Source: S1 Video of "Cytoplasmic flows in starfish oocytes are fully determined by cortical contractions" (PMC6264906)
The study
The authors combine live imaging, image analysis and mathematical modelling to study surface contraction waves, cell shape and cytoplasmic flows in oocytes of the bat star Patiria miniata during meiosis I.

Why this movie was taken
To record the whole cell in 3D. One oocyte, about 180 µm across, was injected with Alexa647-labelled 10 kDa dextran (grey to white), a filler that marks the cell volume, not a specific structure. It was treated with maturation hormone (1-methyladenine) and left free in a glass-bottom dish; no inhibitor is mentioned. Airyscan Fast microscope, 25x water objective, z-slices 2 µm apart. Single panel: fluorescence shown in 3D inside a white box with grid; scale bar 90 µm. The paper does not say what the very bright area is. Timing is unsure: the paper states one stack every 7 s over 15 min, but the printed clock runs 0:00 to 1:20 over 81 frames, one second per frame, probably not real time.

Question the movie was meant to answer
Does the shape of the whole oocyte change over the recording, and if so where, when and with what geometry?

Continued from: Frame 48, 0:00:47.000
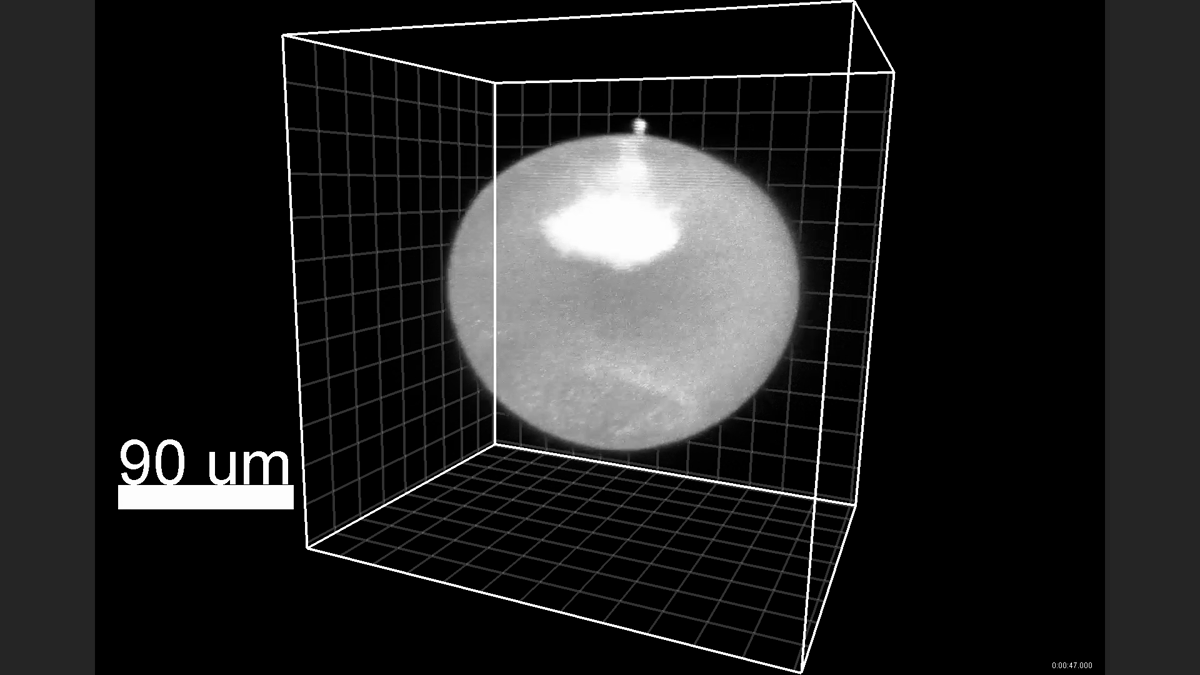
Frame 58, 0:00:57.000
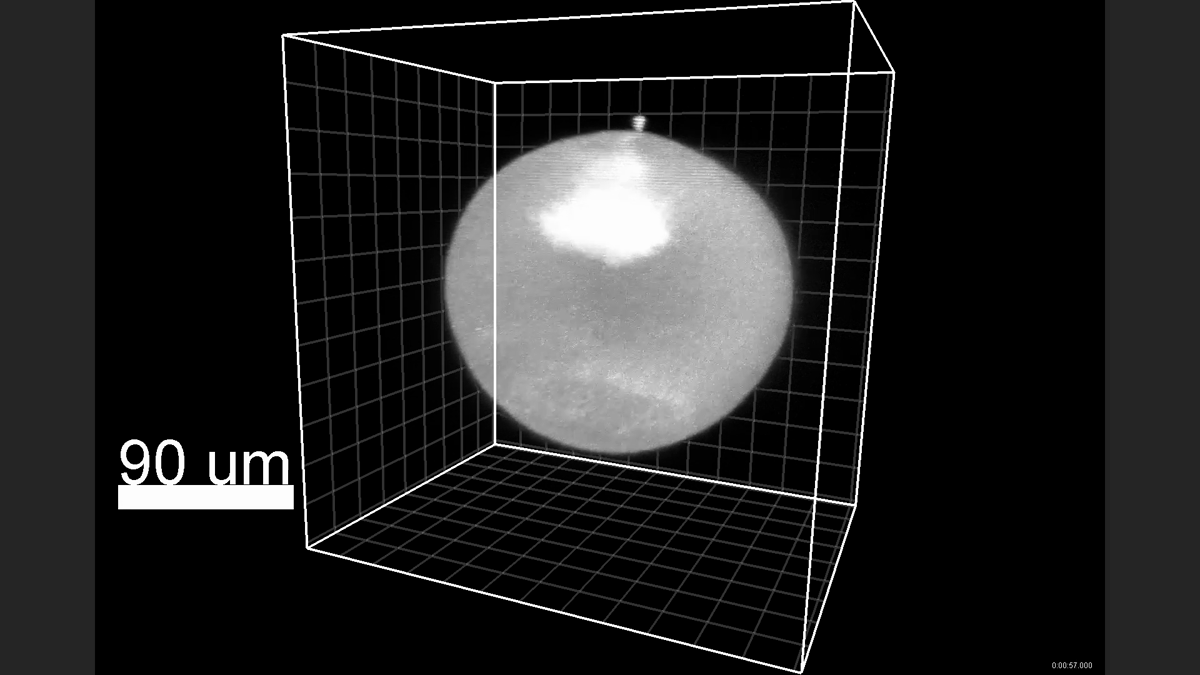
The oocyte is now starting to relax from its flattened shape, as cortical contraction around the animal pole probably weakens and surface tension begins to round the cell. It lengthens along its animal-vegetal axis by about 2% and narrows by about 1%, so it goes from 11–12% to about 8% wider than long. The animal pole rises about 2 µm early and then holds, while the vegetal end moves out about 1–1.5 µm late; drift would move both ends the same way. The recovery is much slower than the contraction, as expected for passive relaxation.

The dextran-rich mass moves about 2 µm back poleward relative to the cell's centre and shifts sideways, and its lower neck fills and broadens, so a weak return flow is likely. One shoulder beside the animal pole becomes straighter, suggesting uneven relaxation, though a slight turn could contribute. The knob persists, small and on a narrow base, and the neck just beneath it fades; this fits a closing polar body but does not prove separation.

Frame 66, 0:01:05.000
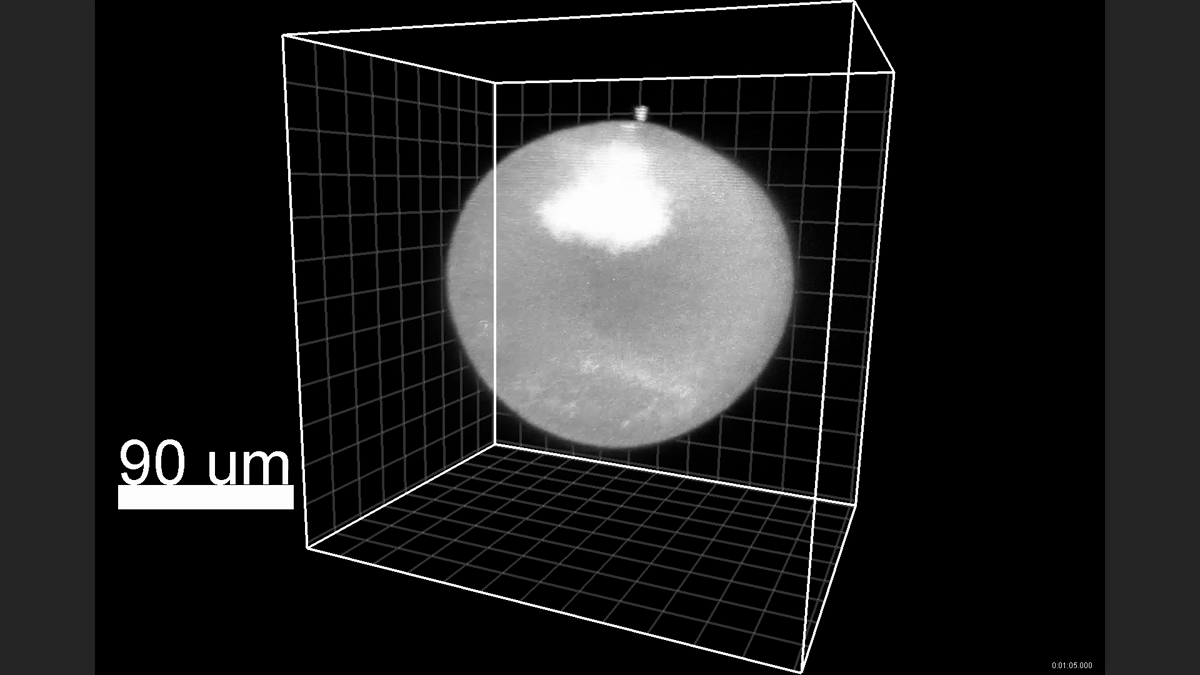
The oocyte continues its slow relaxation, rounding up as cytoplasm refills the region beneath the animal pole. The animal pole rises steadily by about 5 to 6 µm while the vegetal end follows by only about 3 µm. About half of the polar rise is therefore whole-cell drift, and the rest is a lengthening of 1 to 2% with almost no change in width. The cell is now about 6% wider than long, closer to its starting shape, as expected if animal cortical tension is falling back toward that of the rest of the surface.

The dextran-rich mass gains about 2 µm poleward on the cell's centre, and its neck becomes broader and brighter, supporting the weak return flow. The straightened shoulder persists, so relaxation is still uneven.

The knob rides up with the pole at about the same size, which suggests a stable, small polar body. A thin dextran-rich patch becomes visible just under the cortex beside its base, perhaps cytoplasm held near the meiotic spindle site. Whether the knob has separated remains unresolved.

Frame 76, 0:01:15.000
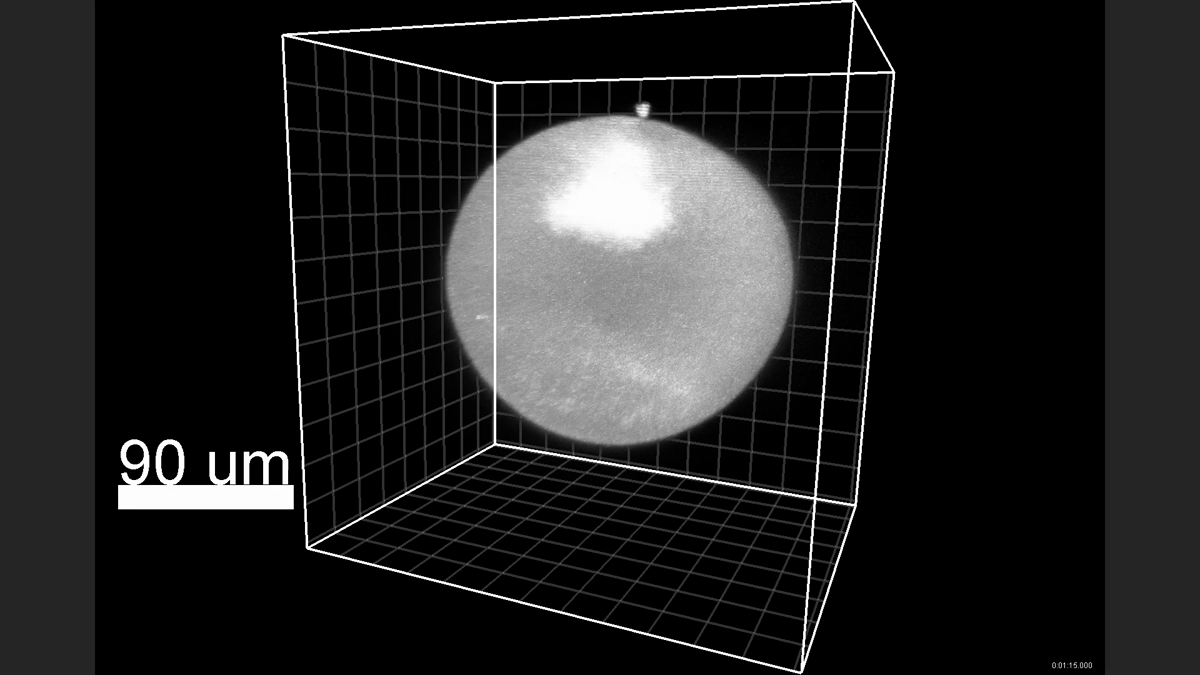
The oocyte has almost stopped changing shape: cortical relaxation has slowed to a near plateau, probably because tension is now close to even again over most of the surface. The animal pole rises about 2 µm, mostly early, and the vegetal end follows by nearly as much, so most of this is whole-cell drift. Any lengthening is under 1%, and the cell stays about 6% wider than long, a little short of a sphere. The straight shoulder beside the animal pole softens only slightly, so some uneven tension or stiffness may persist there.

The dextran-rich mass moves with the cell and keeps its broad neck, so the poleward return flow has largely died away, as expected once the cortex stops driving it.

The knob keeps its size and its place at the animal pole, fitting a stable first polar body, though separation is still unproven. The thin patch beneath its base loses its sharp outline and spreads into a broader layer, but the cytoplasm there stays richer in dextran than on the straight-shoulder side of the knob. This could be material held under the cortex near the spindle site, or simply the edge of the returning neck.

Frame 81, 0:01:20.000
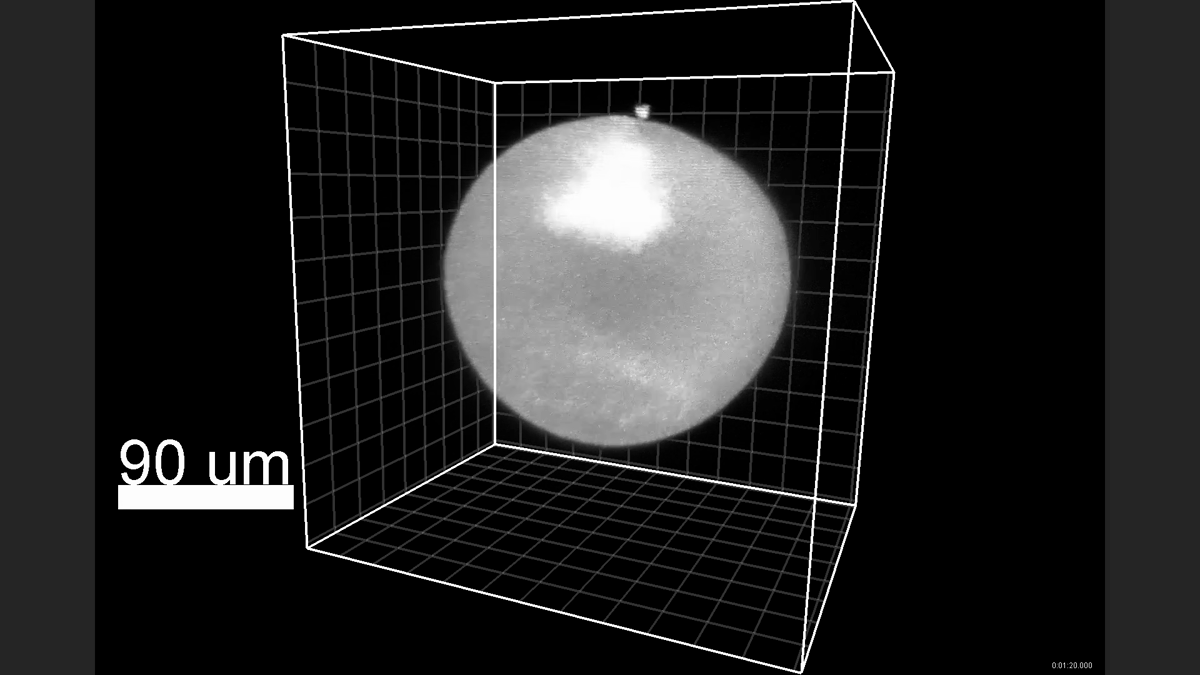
The oocyte's shape has settled: the cortex now holds it at about 5 to 6% wider than long, with no renewed contraction. The outline moves only about 1 µm sideways as a whole, and length and width stay constant within measurement error. The dextran-rich mass keeps its broad neck and its distance from the animal pole, so no axial flow is detectable. The slightly straight shoulder beside the pole also persists, so cortical tension or stiffness may still be a little uneven there.

The small knob remains at the animal pole with unchanged size, supporting a stable first polar body, though dextran still cannot prove separation. A bright speck near the cell's flank fades from view, perhaps through a slight turn or its own movement.

Over the movie the cell elongated mildly as a faint flattening moved along both flanks toward the equator, then flattened strongly from the animal side, then partly rounded up. This sequence fits one passing contraction wave, probably myosin-driven, although only its effect on shape was seen, not the cortical activity itself.

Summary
A maturing starfish oocyte is a cytoplasm-filled cell whose shape is set by tension in its actomyosin cortex. In other work, falling Cdk1 activity after metaphase I lets Rho and myosin sweep a band of contraction from vegetal to animal pole (PMC5636809). Here the oocyte, at first about 5% wider than long, moved its dextran-rich cytoplasm toward the presumed animal pole (clock 0:00–0:16). It then lengthened to about 2% longer than wide by 0:23, while a faint flattening moved along both flanks from the vegetal side to about the equator. From about 0:25 the animal cap sank, the flow reversed and the cell flattened, reaching about 12% wider than long at 0:42, while a dextran-rich knob rose at the pole, probably the first polar body. The cell then slowly rounded up, with weak return flow, and settled at 5–6% by 1:15–1:20. One passing contraction wave explains this order, but cortical activity was not labelled. The printed clock gives order, probably not real time: at the stated 7 s per stack the flank flattening would move at about 40–60 µm/min, near the published wave speed of about 42 µm/min, whereas the printed seconds would make it several times faster.

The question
Yes, the whole oocyte changes shape. The movie answers when clearly, and where and with what geometry partly. The cell elongates mildly along its presumed animal-vegetal axis (0:11–0:23), flattens strongly along it (0:25–0:42), then returns close to its starting proportions (from about 0:45 to 1:20). Frames 0:23 and 0:42 show the contrast best. The largest displacement is at the animal cap, while the vegetal end moves less. During elongation both flanks flatten slightly in a zone that travels toward the animal pole, as expected for a contraction band; it is too faint to be obvious by eye. Width changes in the direction constant volume requires, so shape change is more likely than drift. One fixed view cannot show whether it is symmetric around the axis, and small tilts remain possible. The axis lies close to the optical axis, so absolute roundness is less certain than the changes.

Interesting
1. The straight shoulder beside the animal pole is present at 0:00, smooth at 0:16 and 0:34, and back more clearly on one side at 0:57 and 1:20. A lasting local difference in cortical stiffness, hidden while tension is high, could explain this. Confidence is low, because turning could mimic it. Measuring 3D curvature and probing the same cortex by micropipette aspiration would test it.

2. The knob narrows from about 10–12 to 6–7 µm and dims, mostly between 0:37 and 0:52, around and after peak flattening, while the rest of the cytoplasm keeps nearly constant brightness. A closing ring may squeeze cytoplasm back. Pressure from the wave is a less likely cause of the bulge's first size, because in other work changing the wave's strength left the protrusion's size unchanged, while suppressing contraction prevented pinching off (PMC5636809). Confidence in the shrinkage is moderate, because dimming exaggerates it; in the cause, low. Membrane and myosin markers, plus photobleaching the knob, would show when exchange stops.

3. The dextran-rich mass stays coherent through inward and outward flow, although free 10 kDa dextran should spread within minutes. Yolk-poor former nuclear material may offer more accessible volume. Confidence in the persistence is high; in the explanation, low to moderate, because the display is saturated there and hides any internal gradient. Photobleaching half the mass, and comparing dextran sizes with a yolk marker, would separate trapping from volume exclusion.

